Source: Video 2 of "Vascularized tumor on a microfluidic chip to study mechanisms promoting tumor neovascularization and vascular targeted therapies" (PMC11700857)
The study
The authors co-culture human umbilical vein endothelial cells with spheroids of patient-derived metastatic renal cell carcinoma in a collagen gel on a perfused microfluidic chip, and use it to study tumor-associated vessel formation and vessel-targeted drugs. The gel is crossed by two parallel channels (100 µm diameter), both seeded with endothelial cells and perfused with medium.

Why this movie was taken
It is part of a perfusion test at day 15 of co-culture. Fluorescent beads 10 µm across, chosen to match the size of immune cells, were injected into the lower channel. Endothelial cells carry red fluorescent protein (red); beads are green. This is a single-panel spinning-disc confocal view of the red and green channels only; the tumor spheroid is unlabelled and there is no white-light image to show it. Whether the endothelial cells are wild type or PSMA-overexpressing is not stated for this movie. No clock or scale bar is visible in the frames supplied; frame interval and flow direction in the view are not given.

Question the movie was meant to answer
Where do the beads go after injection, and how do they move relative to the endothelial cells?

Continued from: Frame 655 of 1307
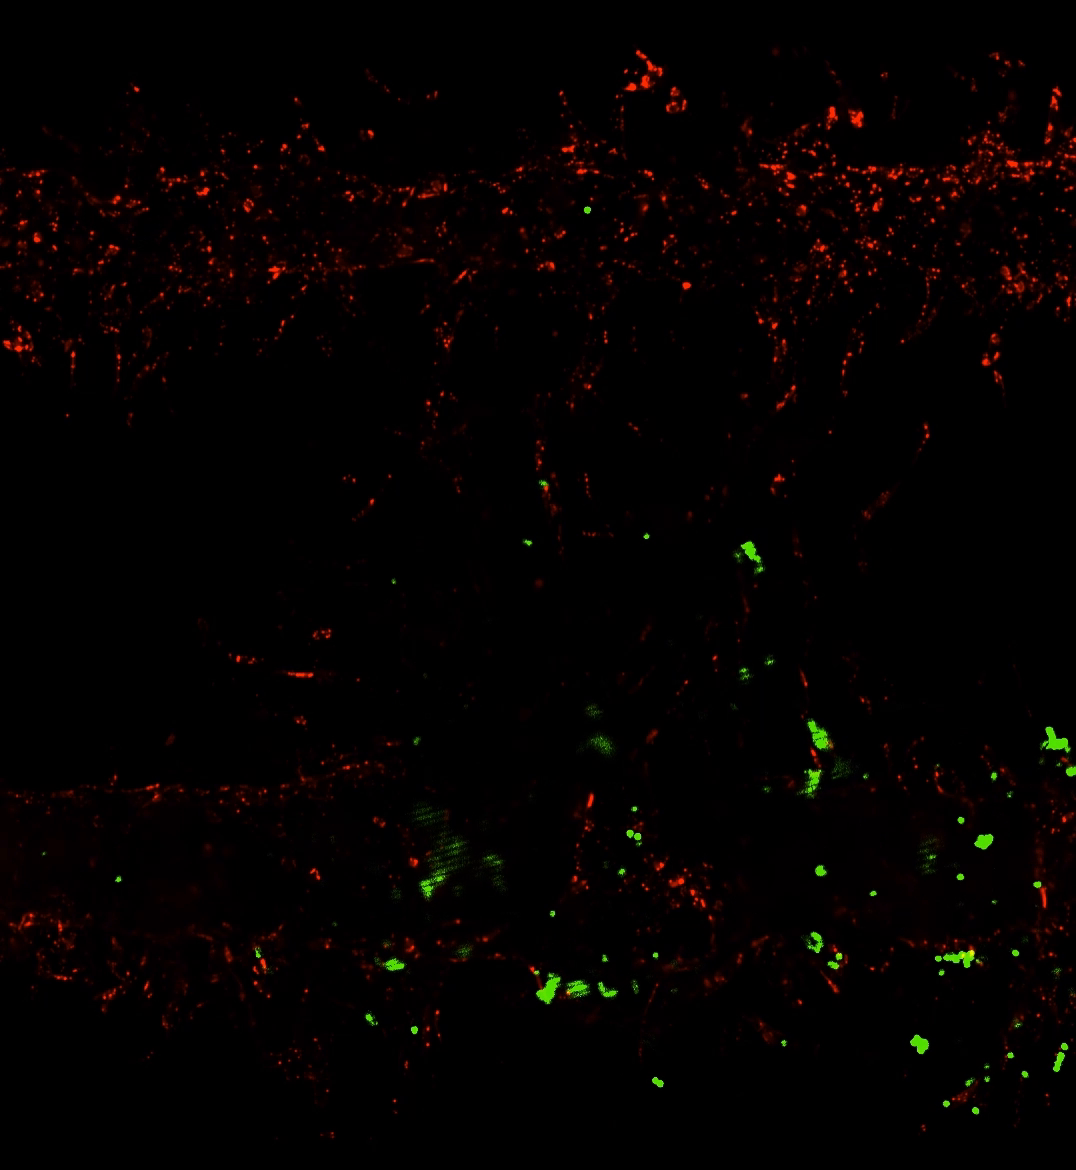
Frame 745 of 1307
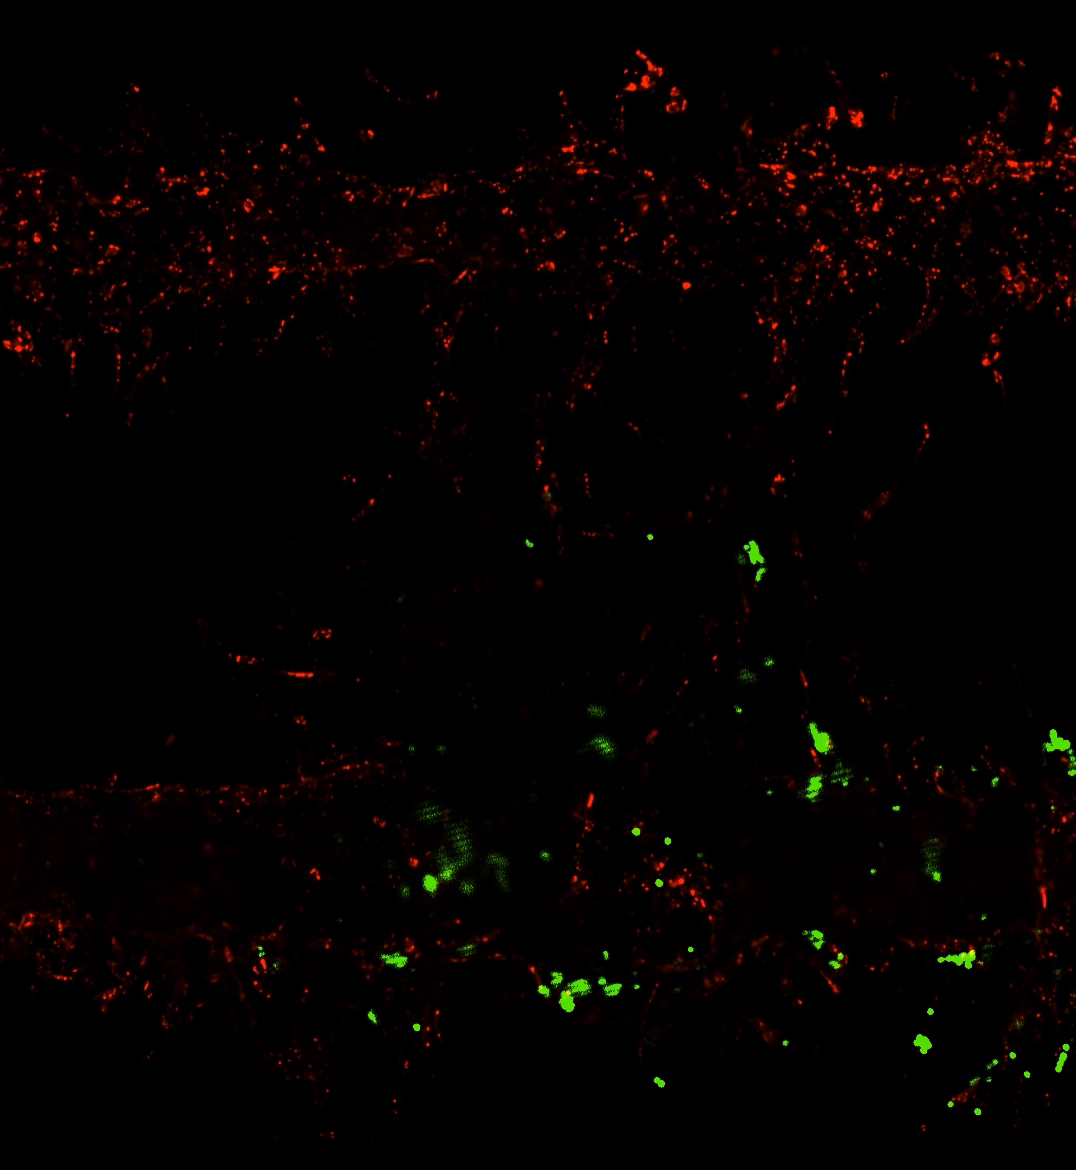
A bead creeping within the tumor's outline now shows slow flow beyond the parent vessels. It hovers at first, slips back a little near frame 682, then glides about 90 µm toward the lower channel over some 30 frames. This is tens of times slower than the fastest upper-channel beads, as expected in a narrow, weakly driven vessel, although an unlabelled path on the tumor's surface is possible. In the upper channel, a pair of beads running away from the sprout-foot side almost stops at that same moment, then resumes. The two therefore probably share one pressure change. The upper channel then looks empty, with no bead lodged, which suggests a passing bolus rather than steady leakage through the visible sprouts.

In the lower channel, one large clump reaches the midway endothelial cluster and is then gone, so the lumen there still passes aggregates. On the outer wall beyond it, the row's largest clump shifts midway and then holds, probably rolled to a new resting point by local flow.

At the tumor, a bead lodges near the blurred pair, though slight refocusing could have revealed it. The sprout-foot pile and deep clump barely change, so these narrow segments are probably near stable occlusion.

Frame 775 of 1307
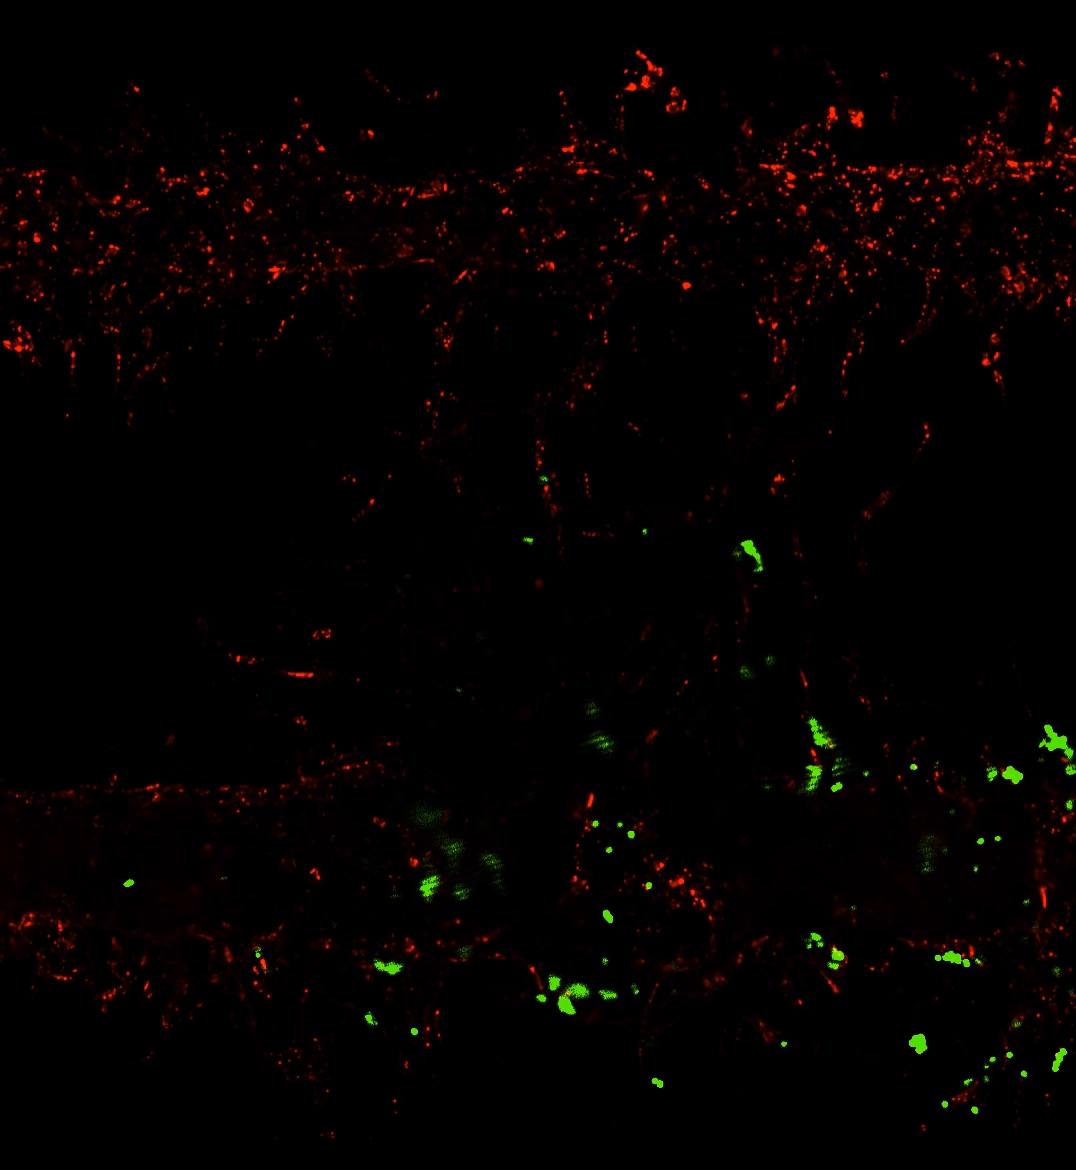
Flow in the lower channel lifts beads from the wall region and carries them along the lumen. What looks like one small clump starts beside the faint deposit beyond the sprout foot, creeps at first, then moves in roughly even, faster steps to the midway endothelial cluster. This supports the proposed flow direction; near-wall drag followed by entry into faster flow would explain the change in speed. A larger clump arrives late along the gel-facing wall, upstream of the sprout foot, while the upper channel stays clear.

The trapped beads barely change until the end, when deposits in separate branches shift and change shape together and a bead brightens along a strand at the tumor's edge. The moving clump's last step is also about twice as long. A pressure pulse is the likelier cause, because earlier shifts of this kind came as upper-channel beads backed up, but with no bead there now a recording gap or slight refocusing cannot be excluded. Single beads also appear within the tumor's outline as the deposits shift, as if drawn along its slow paths.

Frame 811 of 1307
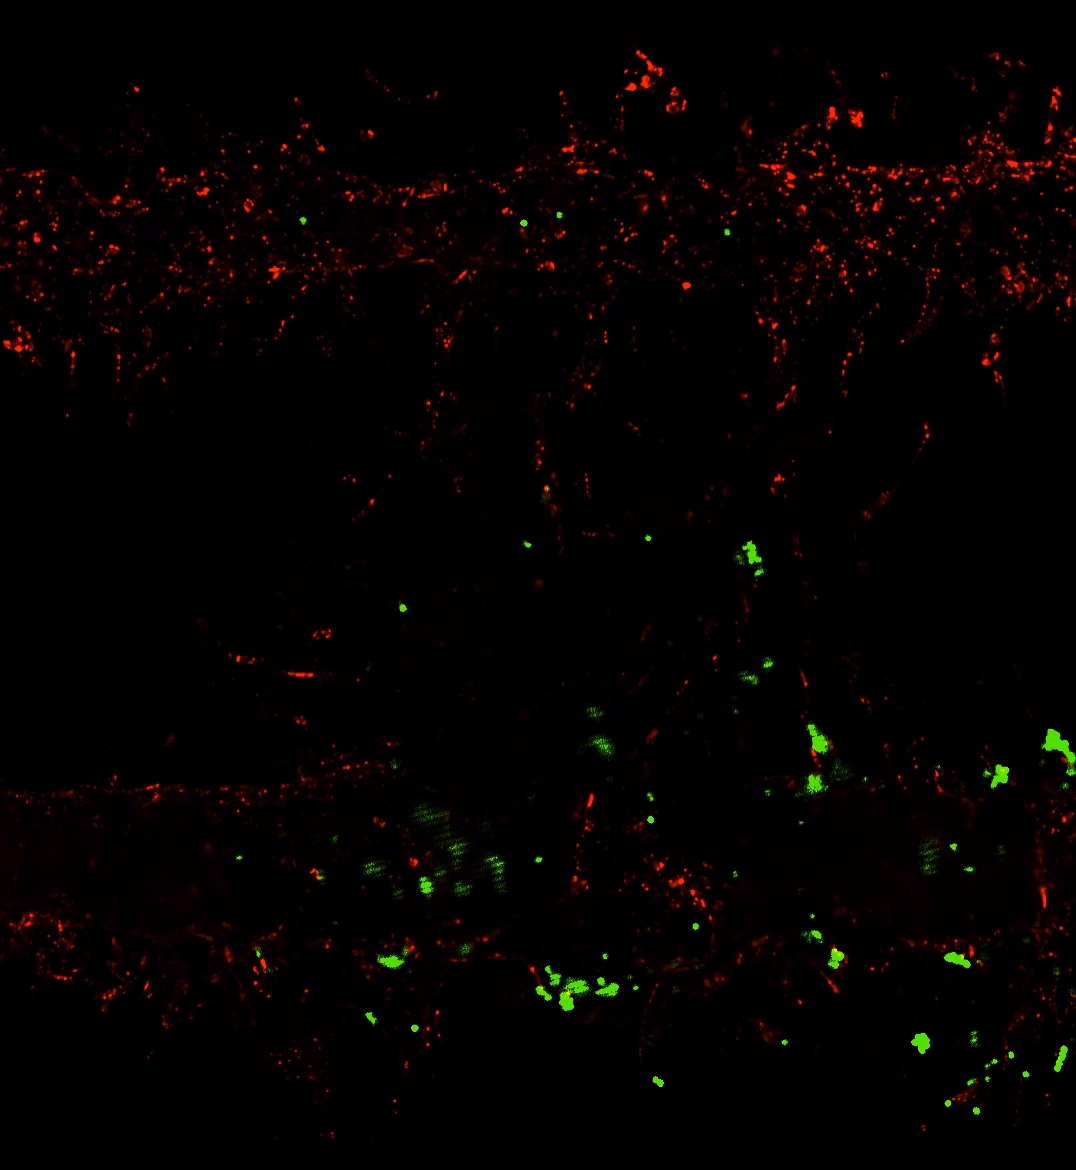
Beads enter the upper channel in separate pulses, and this one shows where they come from. The lumen looks empty for most of the interval; two beads then appear at its upstream end, and soon afterwards four lie spread further along. This supports entry from outside the view over leakage through the visible sprouts, though it does not show how beads reach that inlet.

In the lower channel, the clump that arrived along the gel-facing wall settles against a smaller deposit upstream of the sprout foot and stays, creating a new retention site. Conversely, a few beads peel off the sprout foot and creep into the channel before disappearing, so weakly held beads can still escape. A small clump appears briefly at the midway endothelial cluster, perhaps the same one.

Single beads keep appearing within the tumor's outline downstream of that cluster, some further from the lower channel, strengthening the case for a perfused path in or on the tumor. The RFP signal remains static.

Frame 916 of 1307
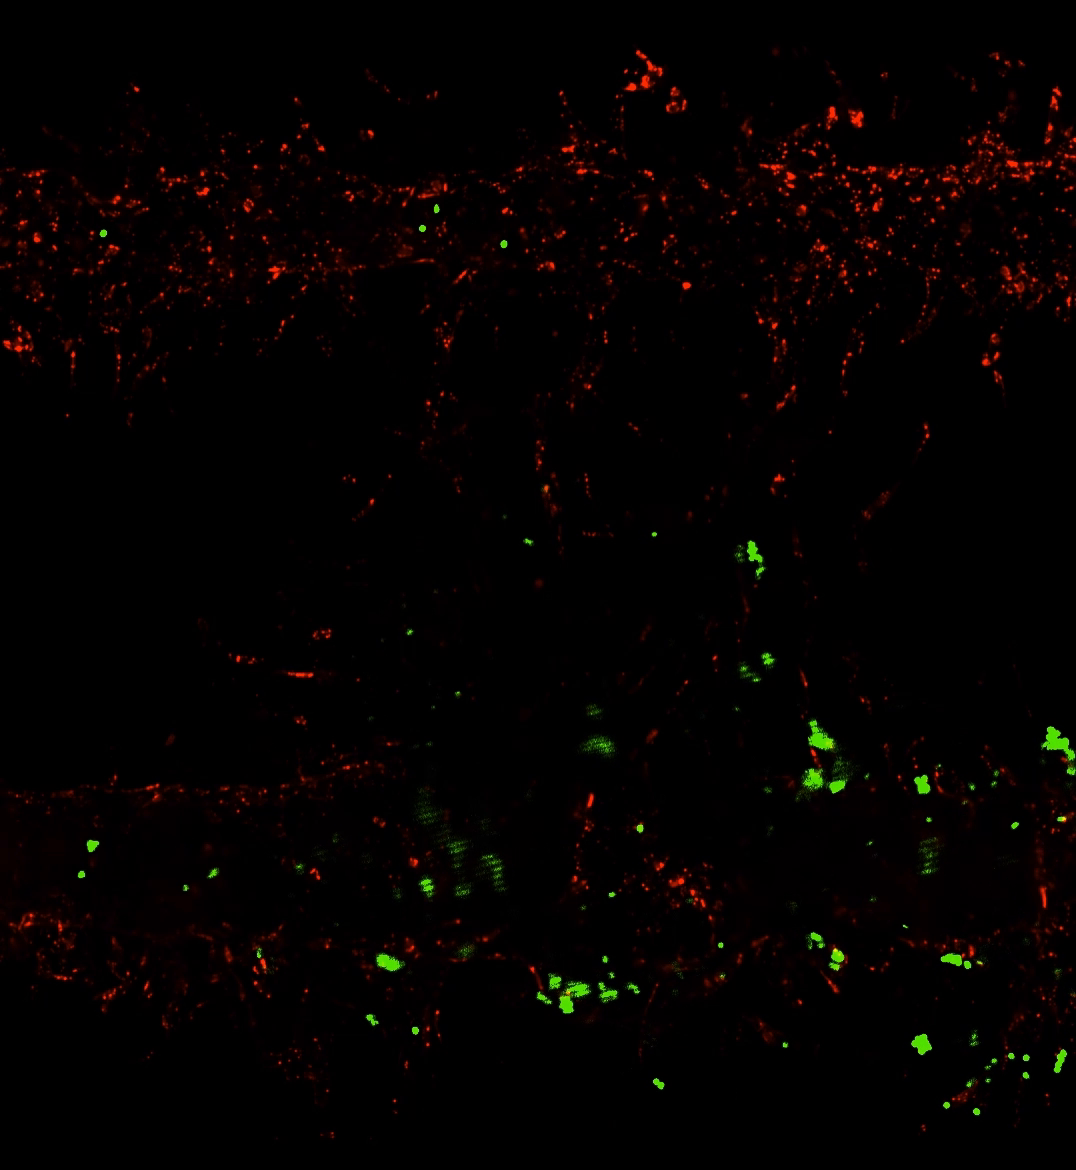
The lower channel is reloading the clogged sprout. A small clump appears along the gel-facing wall upstream of the sprout foot, then sits against the foot's base and stays, so the mouth of this branch catches aggregates carried along the wall. The clump that had settled upstream holds for most of the interval, then appears at nearly the same intermediate spot, as if taking the same path. That retention site was therefore temporary, and adhesion there was probably weak.

Small clumps and single beads now also reach the far part of the lower channel beyond the midway endothelial cluster, confirming that it stays passable. The upper channel carries beads for almost the whole interval, so supply is more continuous than the separate pulses I described. Its flow is unsteady, however: beads shift back together near frames 817 and 847. Later a loose group of four drifts in the usual direction, ever more slowly, until it too starts to move back in the last frames.

Within the tumor's outline, some single beads stay almost in place while others creep slowly toward the lower channel, suggesting lodging and very slow flow side by side. The RFP signal remains static, so it cannot reveal remodelling.

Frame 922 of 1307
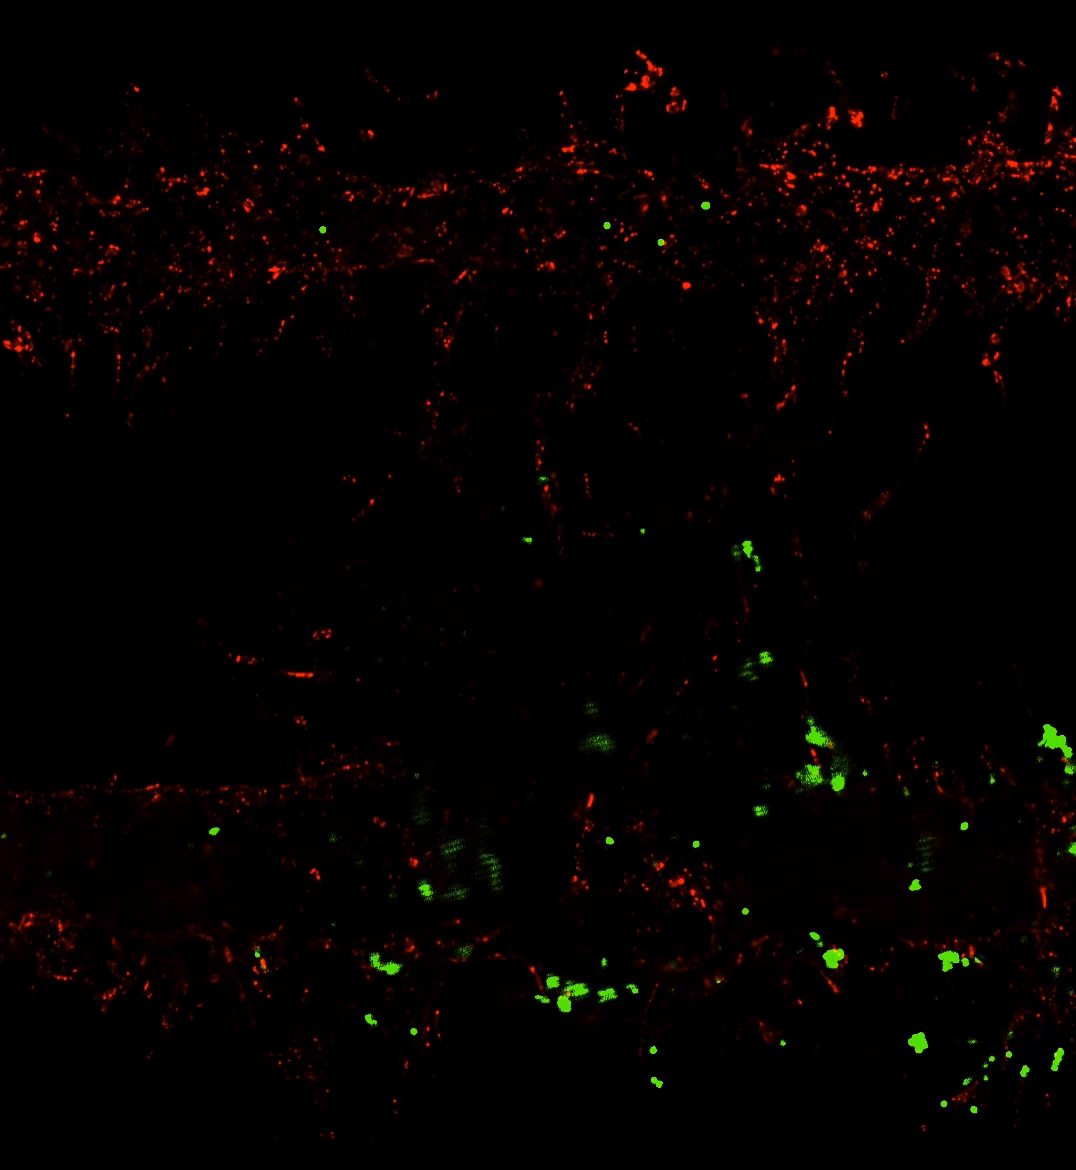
Flow in the upper channel has briefly reversed. Four beads that had been drifting away from the sprout-foot side now move back toward it together, farthest in the middle of the interval and less at its end. Each keeps nearly the same line across the lumen but travels at its own speed, so one overtakes another. This fits laminar flow, where beads move more slowly near the endothelium than in mid-lumen, including at depths this view cannot show. Because all four turn together, a pressure change probably drives it, and lodged deposits in separate branches shift at the same time.

In the lower channel, the usual direction holds. The clump beside the gel-facing wall upstream of the sprout foot is gone, and a similar one appears briefly near the midway endothelial cluster, while a smaller clump creeps the same way near the wall. The pulse therefore acts differently on the two channels, as it might if the pressure difference between them changes.

One bead within the tumor's outline creeps slightly more than its lodged neighbours, suggesting very slow flow there. The main retention sites persist.

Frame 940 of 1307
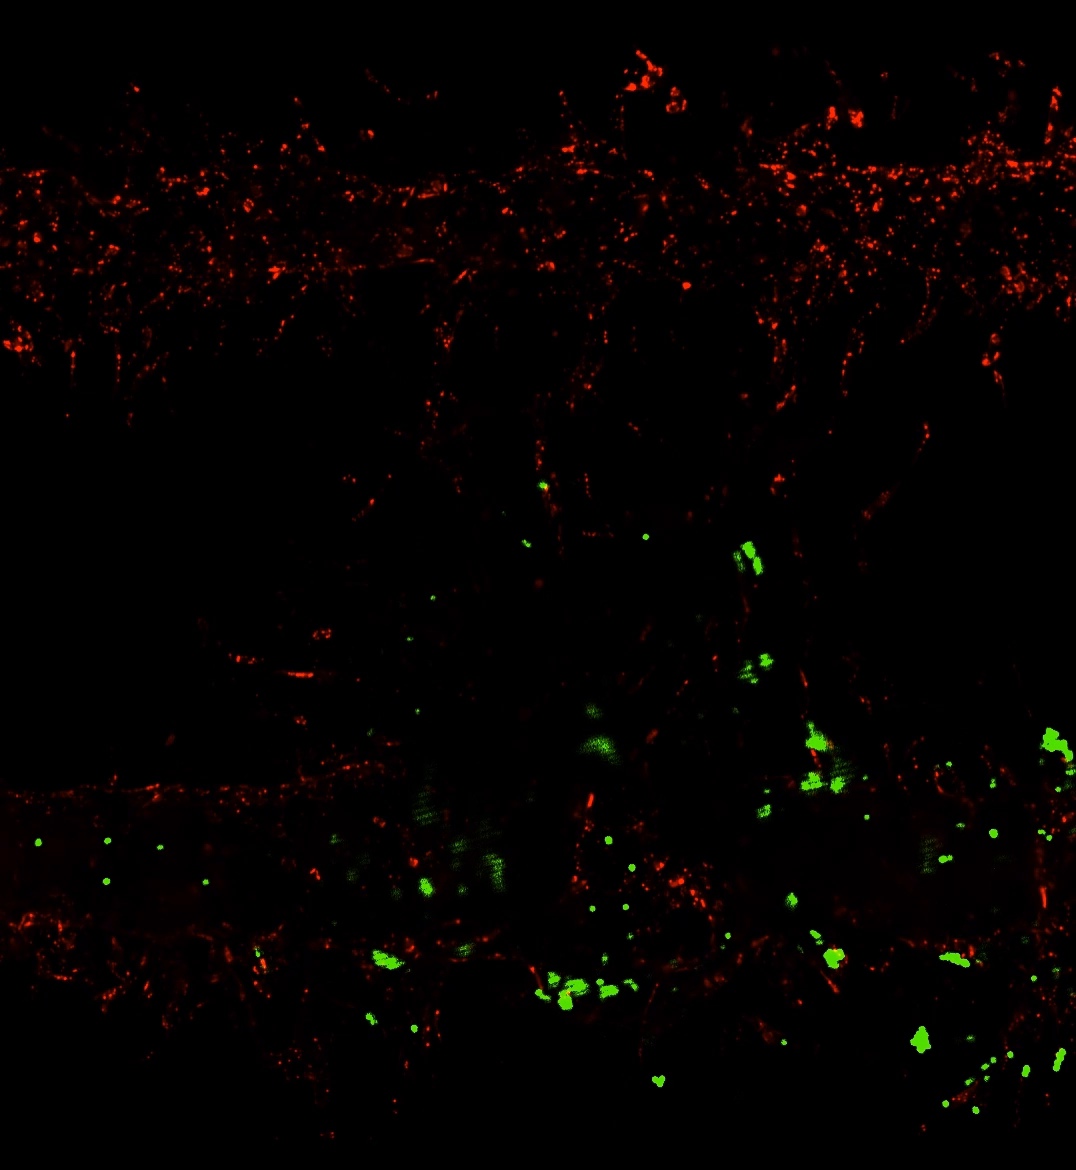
Flow in the upper channel returns to its usual direction and accelerates. The beads that had backed up turn together soon after the interval starts. A trio then keeps its arrangement from the sprout-foot side of the view to the opposite end, with each step longer than the last. A fourth bead further along speeds up in step with them, which argues against local narrowing and for recovery from the brief reversal. The resumed direction is the same as that of the lower channel's clumps.

The upper channel then empties. A wave of single beads appears across the lower channel late and abruptly, including several beyond the midway endothelial cluster. Four small beads also lie strung out within the tumor's outline, above that far stretch, at least two of them having crept there from nearby. They are good evidence of a slowly perfused path in or on the tumor, though its endothelium is barely visible.

One small clump stops upstream of the midway cluster and stays, while the sprout-foot pile and deeper clumps persist.

